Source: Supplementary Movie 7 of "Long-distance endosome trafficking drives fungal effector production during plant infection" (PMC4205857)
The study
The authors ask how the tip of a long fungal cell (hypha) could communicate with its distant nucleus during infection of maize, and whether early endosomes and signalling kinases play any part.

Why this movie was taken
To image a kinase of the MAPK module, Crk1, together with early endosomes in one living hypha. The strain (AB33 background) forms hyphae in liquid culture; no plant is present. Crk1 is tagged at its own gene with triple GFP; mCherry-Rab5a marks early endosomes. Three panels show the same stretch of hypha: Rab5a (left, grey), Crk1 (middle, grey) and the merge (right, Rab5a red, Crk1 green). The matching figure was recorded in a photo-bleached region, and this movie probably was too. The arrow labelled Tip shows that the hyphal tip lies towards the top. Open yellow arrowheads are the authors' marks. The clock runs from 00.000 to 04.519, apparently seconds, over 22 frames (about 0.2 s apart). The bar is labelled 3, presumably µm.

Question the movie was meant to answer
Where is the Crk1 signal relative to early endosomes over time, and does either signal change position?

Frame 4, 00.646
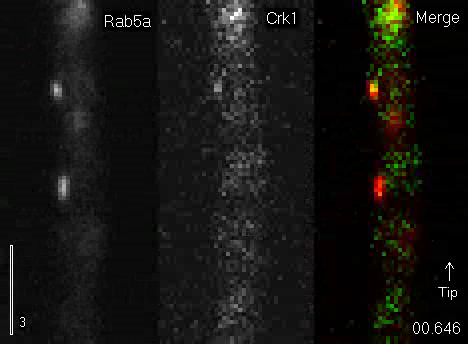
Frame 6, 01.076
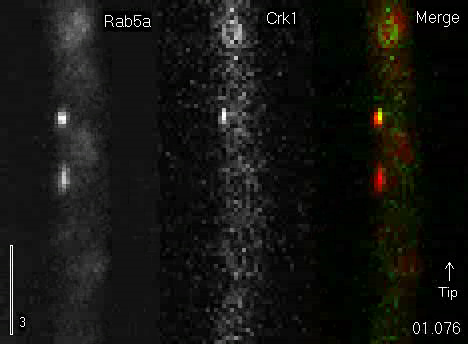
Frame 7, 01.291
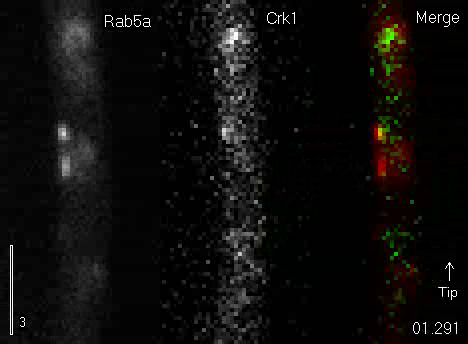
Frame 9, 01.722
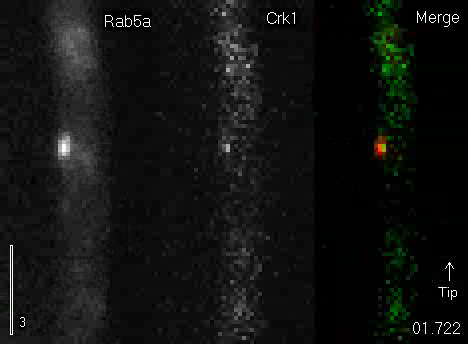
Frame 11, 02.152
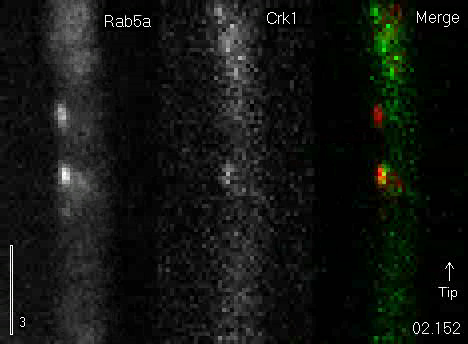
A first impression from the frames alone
A broad Crk1-rich zone first overlaps blurred Rab5a, then seems to move away from it toward the nucleus. In frames 4-8 the blurred Crk1 patch lies over blurred Rab5a near the tipward edge, and the notes favoured out-of-focus endosomes carrying kinase. Later the two signals no longer coincide. Blurred Rab5a stays near the stalled former partner through about frame 19. The clearest Crk1 zone in frames 18-20 lies roughly 1.5-2 µm farther from the tip, with little Rab5a above background. The frame 22 mid-hypha spot, dismissed as noise, lies just beyond that zone. If this is one zone, it drifts at somewhat under 1 µm/s, slower than the motor runs. That could mean unbleached cytosolic Crk1 entering from the tip side, Crk1 leaving its membranes, or Crk1 on a carrier with little Rab5a. Identity is uncertain across frames 10-16, where signal is weak. This reading weakens the notes' view that the patch shows further Crk1-loaded endosomes.

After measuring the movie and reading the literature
Kinase-rich stretch beside, not only on, endosomes
In one fungal thread a blurry cloud of the kinase Crk1 first moves together with out-of-focus endosomes, and later a second Crk1-rich stretch with little endosome marker appears further from the tip while the first one remains, but the movie does not show that the cloud left its endosomes or that the second stretch moves.

The tests that could decide the cause cannot be run here: no free-3xGFP movie, no unbleached control, no second movie with both markers. The test for movement of the late zone came out against it. All numbers are from one hypha over 4.5 s.

The first reader saw a Crk1 zone over blurred Rab5a that later seemed to move off without it. I made kymographs of the hyphal body, leaving out the sharp endosomes at the edge, and used within-frame ratios because contrast changes in every frame.

The early half holds, but not as a slow drift. In 7 of 7 frames (3-9) the Crk1 and Rab5a hazes move away from the tip together; Crk1 runs at about 1.4 µm/s. Out-of-focus endosomes carrying Crk1 explain this best, so the earlier notes stand for this patch.

The late half holds only as an intensity pattern. In 5 of 5 frames (16-20), Crk1 at 3-4 µm is 1.7-2.8 times the mid-hypha level, above every 1-µm window of the quiet stretch. In fixed windows the Rab5a-to-Crk1 excess there is 0.28, against 1.41 nearer the tip in the same frames.

Several results speak against a zone that left its endosomes. Crk1 stays over the stalled Rab5a as well, and is mainly elsewhere in only 3 of 5 late frames. The 3-4 µm stretch is also bright in 5 of the other 17 frames, and is already Rab5a-poor in frames 9-15. The late peak's drift gives p=0.18 (frames 15-22) or 0.47 (16-22); only a start at frame 13 gives p=0.034. The two halves of the hypha place the peak up to 0.8 µm apart. A single 0.9 µm/s line beats shuffled frames, but a free tracker stays near 1.4 µm.

I now favour uneven, less bleached tipward cytoplasm for the late stretch (about 45%) over Rab5a-poor carriers (about 25%). Fast diffusion argues against a lasting band, but widths are noisy and D was not measured.

Fig. 7a seems to show the same cell, with a tipward Crk1 haze, and one Crk1 track elsewhere without visible Rab5a, read by eye. Fig. 7b and Supp. Figs 5 and 6 have Crk1 without Rab5a. The passages read do not discuss the haze. The nearest paper is the source itself; what is new is one measured ratio in one cell.

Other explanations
A. Blurred Crk1 carriers with little Rab5a, about 25%. For: ratio 0.28 in fixed windows; a green-only Crk1 track elsewhere in Fig. 7a. Against: no particle resolved, late movement p=0.18-0.47, halves disagree; faint Rab5a there not excluded.
B. Crk1 leaving membranes when Rab5a stalls, about 8%. For: Crk1 at 2.1 and 2.75-2.9 µm, Rab5a at 1.8-1.95, frames 9-10. Against: Crk1 remains over the stalled Rab5a through frame 22.
C. Photon noise plus contrast scaling, about 12% for the enrichment, much more for its apparent drift. Against: 5 of 5 frames above the quiet-stretch maximum. For: quiet stretch may understate noise in brighter cytoplasm.
D. Thickness or focus, about 10%. Against: Rab5a is not raised in step. Not tested with a volume marker.
E. A single zone drifting at 0.9 µm/s: cuts across A-D, about 10%. For: shuffle tests 0/100 and p=0.005. Against: tracker stays near 1.4 µm, early speed is 1.4 µm/s, main peak returns to 0.9-2.1 µm in frames 11-16.

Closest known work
Nearest: PMC4205857 (source, opened): Crk1 on moving Rab5a endosomes, plotted in Fig. 7a. What is left as new: the measured low Rab5a:Crk1 ratio of one stretch in one cell. PMC4148197 (review, passages opened): Rab5 is replaced by Rab7 as endosomes mature, a possible route to Rab5a-poor carriers; Crk1 not in the passages returned. PMC5476193 (review, passage opened): diffusion plus endosome transport spread ribosomes; different cargo. PMC4895713, PMC9882315, PMC6385319 (search openings only): endosome-driven mixing, hitchhiking, and Akt on neuronal Rab5 endosomes; related kind, not this observation.

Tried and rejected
Late drift by permutation: not significant in frames 15-22 and 16-22, p=0.034 only if frame 13 is the start. Split halves: weak agreement. Ratio at Crk1 peaks (0.13-0.46) dropped because choosing Crk1 peaks lowers it; fixed windows used. Pixel-based z replaced. Faint Rab5a on the late track: local excess 0.00-0.04, pooled r=0.14, inside shift controls -0.30 to 0.36; undecided. Bleed-through: bottom Rab5a 2.4-7.0 times floor while Crk1 there is 0.87-1.54 and does not follow it; not the cause. Registration 0.0 µm median; frames not duplicated. Crk1 centroid shows no steady drift.

